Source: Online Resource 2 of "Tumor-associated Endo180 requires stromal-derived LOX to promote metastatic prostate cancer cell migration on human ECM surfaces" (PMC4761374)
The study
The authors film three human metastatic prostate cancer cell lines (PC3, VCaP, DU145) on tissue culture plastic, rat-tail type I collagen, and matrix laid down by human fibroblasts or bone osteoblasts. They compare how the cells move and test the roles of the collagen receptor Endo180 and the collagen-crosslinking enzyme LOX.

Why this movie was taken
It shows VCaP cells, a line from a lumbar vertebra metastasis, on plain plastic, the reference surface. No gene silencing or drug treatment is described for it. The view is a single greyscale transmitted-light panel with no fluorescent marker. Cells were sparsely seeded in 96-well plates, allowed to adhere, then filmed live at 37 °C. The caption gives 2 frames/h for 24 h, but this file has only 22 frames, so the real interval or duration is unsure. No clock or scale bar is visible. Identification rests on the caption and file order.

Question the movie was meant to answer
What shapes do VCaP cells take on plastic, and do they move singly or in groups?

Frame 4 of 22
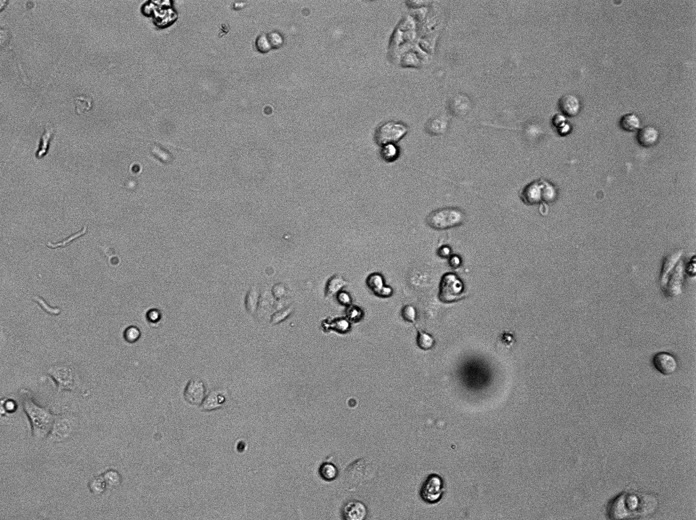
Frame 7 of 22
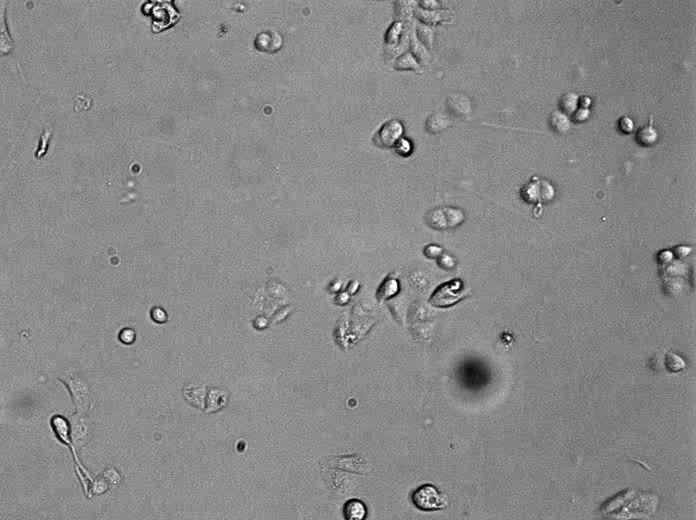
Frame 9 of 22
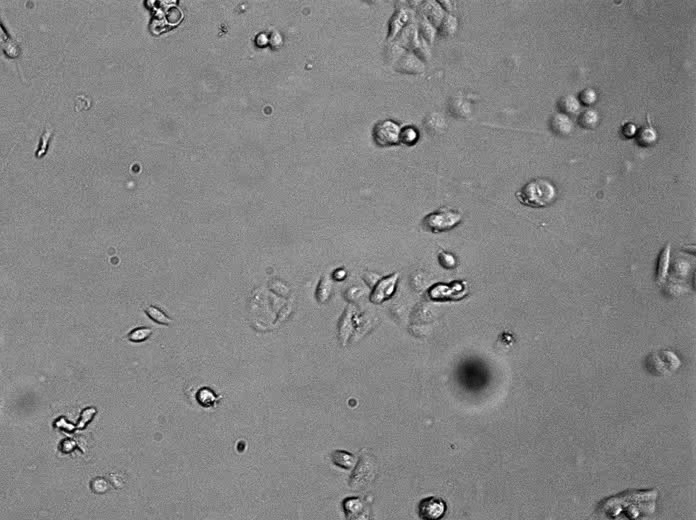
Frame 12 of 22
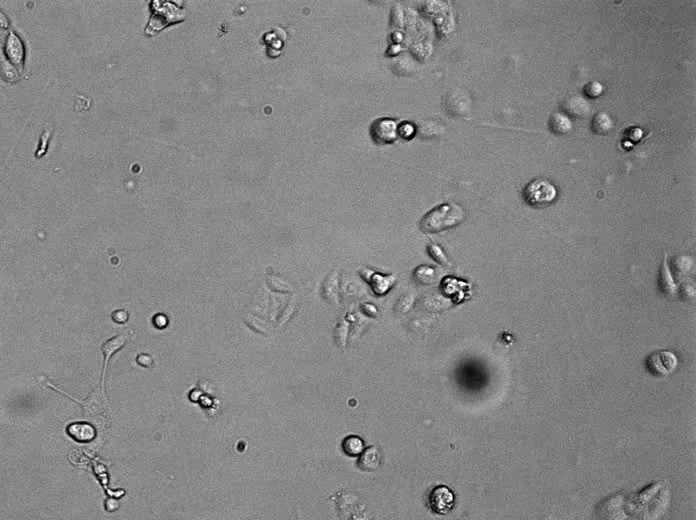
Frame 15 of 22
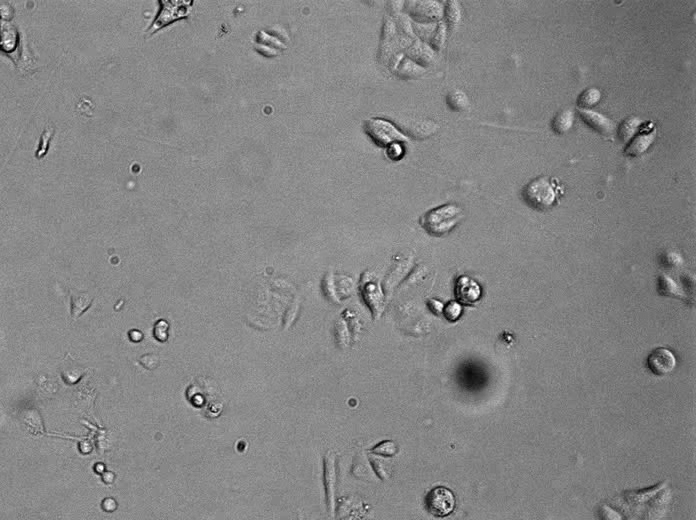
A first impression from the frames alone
One cell appears to complete a whole division-to-division cycle in about 17 frames. The frames show one cell of the original pair becoming two bodies in frame 4. One probable daughter stays in the quartet, elongates in frames 14-20, and is replaced by two bright bodies in frame 21 that become two smooth touching ovals in frame 22. This gives a lineage-based clock, independent of the rough cell counts. Inference: 17 intervals is about 8.5 h at the captioned 2 frames/h, implausibly short for a human carcinoma cell, or about 19 h if 22 frames span 24 h. VCaP is generally known as slow-growing, so even the longer value is fast. The frame interval may be wrong, a fast subclone may exist, or the file may show a different line.

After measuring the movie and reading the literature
One whole cell cycle, on an unreliable frame clock
One filmed cancer cell is born and divides again about 17 frames later, probably an ordinary cycle of 16-20 hours in a film whose stated half-hour frame interval looks wrong; this single cell cannot show whether the cells are really the slow-growing VCaP line.

Two things cannot be tested here and come first: the true time between frames, and whether these cells are VCaP. No timestamp or genotype is available.

What can be seen is one cell cycle. In the upper right, the lower cell of a pair rounds in frame 3 and cleaves in frame 4; its partner rounds in frame 5 and cleaves in frame 6, so two founders make the quartet. The inner-left cell of the quartet flattens, becomes a spindle, and in frame 21 gives way to two bright bodies, two smooth ovals in frame 22. Rim contrast rises as at the frame-4 division, though rounded neighbours also score high, so the shape carries the argument. One weak link, between frames 5 and 6, could shorten the cycle from 17 to 15 intervals. There is no drift, splice or repeat. This is one clear case and one ambiguous one; none was completed in the clusters traced in other movies.

In hours, the case depends on the clock. Methods state a frame every 30 minutes for 24 hours, about 48 frames; 5 of 5 movies opened have 22. At 30 minutes the cycle would last about 8 hours, implausible for a human carcinoma cell. If the film spans 24 hours it lasts 16-19 hours, which is ordinary. Mitotic rounding agrees only softly: 4 of 13 divisions went from unrounded to cleaved in a single interval, but one cell stayed round for at least three frames. Population growth does not help: covered area doubles in 32-35 intervals here, 33-46 in DU145 and 30-63 in PC3 depending on threshold, believable with either clock.

Does the cycle make the line suspect? Not by itself. A 22-frame film can show only short cycles, so the cell is selected, and covered area doubles about half as fast. I first thought this film outgrew PC3 and DU145; the threshold test removed that claim. What remains is the paper's own 48-hour MTT, with VCaP level with PC3 and above DU145, and the recalled slow growth of VCaP, which I did not find in an opened paper. A fast passage is possible, since VCaP growth can increase over passages in testosterone.

The paper shows this field only for migration mode and reports no division timing in the passages read. Lineage timing is established, for example in colon cancer cells. The lineage is real; the surprise comes mainly from the stated frame rate.

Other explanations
1. Caption interval correct and a true 7.5-8.5 h cycle: about 5%. For: Methods and captions agree; growth does not exclude 30 min. Against: the cycle length itself and the frame count.
2. Genuine VCaP, with one fast cell or a fast passage: compatible with everything seen. A 22-frame film can show only short cycles, so this case is selected; population area doubles in about 32-35 intervals, twice as long. PC9942993's correct id is PMC9942993: VCaP growth was markedly enhanced after 23 passages in testosterone.
3. Mislabelled or contaminated line: about 20%, untested. For: the paper's 48-h MTT puts VCaP on plastic (about 0.55) level with PC3 (about 0.54) and above DU145 (about 0.32); growth in this film is comparable with PC3 and DU145; cells stretch into spindles. Against: a first setting suggested VCaP grew faster than PC3, but this was not robust: PC3 ranges 29.7-62.7 intervals and overlaps the main movie. MTT also reflects metabolism and adhesion. Slow VCaP growth is recalled, not verified in a paper opened here.
4. Frame 21 is death or blebbing: about 4%; two equal smooth ovals in frame 22 argue against. The film ends there, so the daughters' survival is unseen.
5. Tracking swap in frames 5-6: about 10%; changes 17 to 15.

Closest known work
Nearest opened: PMC6299096 (passages). Same: division-to-division times from time-lapse lineages of a cancer line; sister correlation 0.73 over 80 pairs. Differs: colon cancer, many lineages. Left as new: only one cycle in a movie labelled VCaP, on an uncertain clock, so no biological novelty.
PMC9942993 (opened): bulk VCaP growth changes with passage and testosterone; no single-cell cycle.
PMC10564233 (opened): live imaging of VCaP, PC3 and DU145, STR profiled, VCaP in DMEM rather than the RPMI used here; no lineage timing in the passages returned.
PMC9234122 (opened): VCaP sublines; no doubling time in the passages returned.
PMC13624361 (search result only): lineage lifetimes in a breast line.

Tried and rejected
Drift, repeated or spliced frames: rejected.
Claim that VCaP grows faster per frame than PC3 and DU145: dropped after the eight-setting test. Area doubling in intervals: VCaP plastic 31.6-35.2, VCaP collagen 23.3-34.8, VCaP osteoblast 30.5-40.0, DU145 32.8-46.0, PC3 29.7-62.7; PC3 background texture also rose (2.12 to 2.50).
Dark-rim objects as a cell count: rejected; in DU145 it falls from 71 to 49 while area rises.
Second complete cycle in other clusters of the main, VCaP collagen and DU145 movies: none caught at both ends without ambiguity.
Interval from published velocities: not done, no trustworthy pixel size. Published VCaP doubling time: not located in papers opened.

